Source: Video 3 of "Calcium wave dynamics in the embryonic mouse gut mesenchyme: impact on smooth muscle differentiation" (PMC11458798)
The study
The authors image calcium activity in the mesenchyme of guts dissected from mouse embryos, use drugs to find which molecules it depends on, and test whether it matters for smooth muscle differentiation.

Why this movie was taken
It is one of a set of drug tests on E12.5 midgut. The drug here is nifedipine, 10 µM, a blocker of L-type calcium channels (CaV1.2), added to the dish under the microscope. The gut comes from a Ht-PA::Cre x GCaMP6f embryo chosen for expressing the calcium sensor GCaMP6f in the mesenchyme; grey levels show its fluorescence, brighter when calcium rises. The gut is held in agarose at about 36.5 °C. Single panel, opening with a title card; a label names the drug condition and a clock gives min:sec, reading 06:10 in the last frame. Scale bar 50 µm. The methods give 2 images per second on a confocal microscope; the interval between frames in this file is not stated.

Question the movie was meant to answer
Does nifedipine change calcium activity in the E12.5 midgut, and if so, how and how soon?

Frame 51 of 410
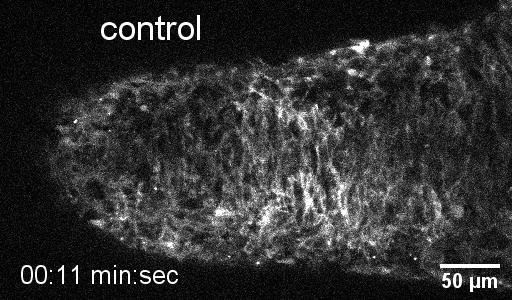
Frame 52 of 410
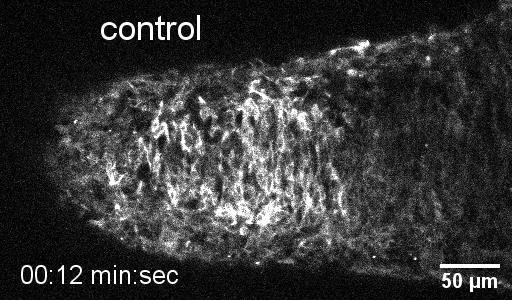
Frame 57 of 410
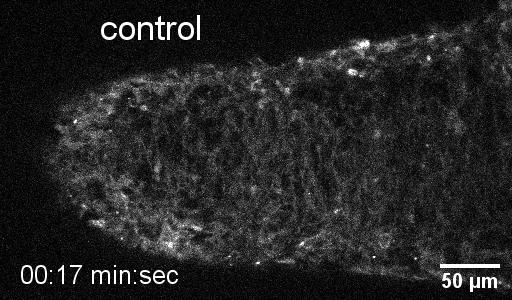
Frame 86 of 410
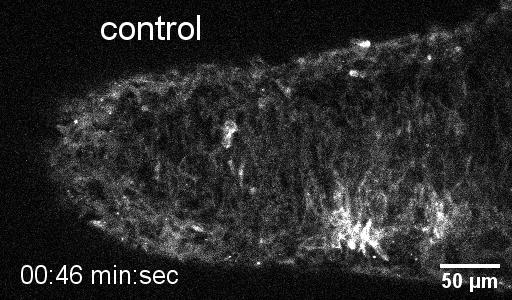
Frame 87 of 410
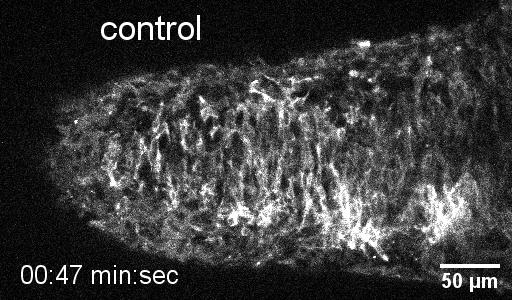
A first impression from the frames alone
Nifedipine-period waves lose most of their calcium amplitude but still recruit distant cells within about a second. Frames: control waves raise mean GCaMP6f by about 70-90% (frames 50-55, 72-75, 86-93). Waves after the label reach nearly 40% at 131 s, then about 15-22% (near frames 218, 241, 254, 270, 307, 368), yet several cross about 170-250 µm in one second. Knowledge: if L-type current alone carried the regenerative wave, block should slow or stop it. Inference: the signal that spreads may be separable from the calcium it loads into cells, through residual CaV1.2, another conductance or store release. The changed optical section is the main alternative, but the 201 s wave is about half as strong as the 131 s event in a similar plane.

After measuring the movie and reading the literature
Weak calcium waves briefly outlast nifedipine in gut
In one embryonic mouse gut, six faint calcium waves still crossed much of the visible tissue during the first four minutes or so of nifedipine, although the paper's text says waves stopped at once; its own trace plots most of them as small bumps.

The tests that would settle the cause cannot be run on this file: a locked plane, vehicle, washout, a dose series, faster imaging, and blockers added on top. What follows concerns one gut.

At E12.5 the mouse midgut has just formed its first muscle ring, and strong calcium waves cross it a few times a minute. The paper says nifedipine stops them at once and scores zero in four of four guts. The movie is less absolute. Before the drug, three main waves raise brightness over the tissue by 73-97%. The field is then lost for about 35 s and found again in another section. Once it settles, six wide events appear, each raising brightness by 15-22%, the last 229 s after the label. They are not a flash or a shift: dark background and tissue position hold still. A moving edge is resolved in three of six, rightward in two and leftward in one.

Three limits matter. Speed: edges cross about 185-235 um in one frame, as in control, but at one frame a second these values are set by sampling and the field edge; the paper's control speed is about 356 um/s, so a moderate slowing would not show. Plane: the stronger event at 131 s was recorded during drift in a different section, so it is not a fair reference for later waves. Evenness: the core loses about 85-93%, upper rim and tip about 67-89%, lower rim about 50-73%. Different section or different cells could each explain this. The weaker match between the rise and cell texture also leaves room for light from other planes.

The paper half contains the observation. Fig. 4a plots small peaks after nifedipine whose spacing matches five of the six waves plus the earlier event; its trace ends before the last. The text and Fig. 4b call this abrogation. That the bumps are travelling, tissue-wide events is not said.

The likeliest cause is ordinary: incomplete block near the failure point of an excitable sheet, distorted by the section change. Gaps lengthen from 13 to 62 s and the last wave is weakest in three of four regions. Against this, median amplitude is nearly flat, and the final 40 s of silence is shorter than the preceding gap, so the waves may not have ended. A separate carrier is possible but untested: adult colon interstitial cells keep about a tenth of their activity in nicardipine, while chick organoids and rat artery fall silent in nifedipine.

This qualifies 'immediately abrogated' in one sample. It does not show that the spreading signal is separable from L-type calcium.

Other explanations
1) Mostly a section change (15%). For: the field was lost about 35 s and re-found; the late core is nearly silent and activity is U-shaped. Against: all four regions drop by half or more; core resting brightness is similar (29-30 versus 25-28); the authors' trace also collapses, but it is probably this same movie, so it is not independent.
2) A dihydropyridine-resistant carrier (T-type, store release, other conductance) spreading apart from L-type calcium load (15%). For: waves persist and median amplitude plateaus. Against: they become rarer; 0 of 4 guts scored with waves in Fig. 4b; no second blocker was used.
3) Different cells with different drug sensitivity (7%). For: core versus lower rim; recurrent bright sites. Against: upper rim and tip lose almost as much as the core; no marker; section changed.
4) Flash, motion or display artefact (<2%): rejected.
5) Light breakdown of nifedipine under imaging (about 1%): untested; waves decline rather than recover.

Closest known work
Nearest: PMC11458798 (source, opened): plots 5 of the 6 late events as small peaks; only their tissue-wide travel, both directions, uneven loss and the sixth event are left unstated.
PMC7806270 (opened): adult mouse colon interstitial cells; nicardipine leaves about 10% of calcium transient area, isradipine about 18%, T-type blockers 32-56%. Same: small residue under L-type block. Differs: adult, other cell type, spread of the residue not examined in the passages read.
PMC12373395 (opened): chick gut organoids; 1 uM nifedipine erases interstitial-cell transients, reversibly. Opposite outcome.
PMC6169741 (opened): rat artery muscle; 10 uM nifedipine fully blocks propagating calcium waves. Opposite outcome.
PMC11363105 (opened): same group, fetal enteric neurons; nicardipine almost abolishes activity.
Nine searches found no report of residual embryonic gut waves in nifedipine. Nifedipine-resistant adult slow waves are established knowledge, not checked in an opened paper.

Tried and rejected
Flash or gain change, tissue shift, repeated frames: rejected. Out-of-focus glow only: correlation of the rise with resting cell texture is 0.09-0.15 versus 0.22-0.30 in control and -0.06 null; this is weaker than control, so some glow from other planes is not excluded and counts against a clean in-plane reading. Speed comparison: not resolvable. Bright cells lagging the bulk: looked likely by eye in frames 218 and 308, but hot spots peaked with their surroundings in most events; dropped. A rim-versus-core rule: dropped, since upper rim and tip lose nearly as much as the core. An enoxolone contrast in which amplitude and area shrink strictly together: dropped. My earlier remark that the reader's control amplitude was too low: dropped; it matches the whole-tissue mask. Flashes at frames 287 and 341 are local (area 0.02-0.04).

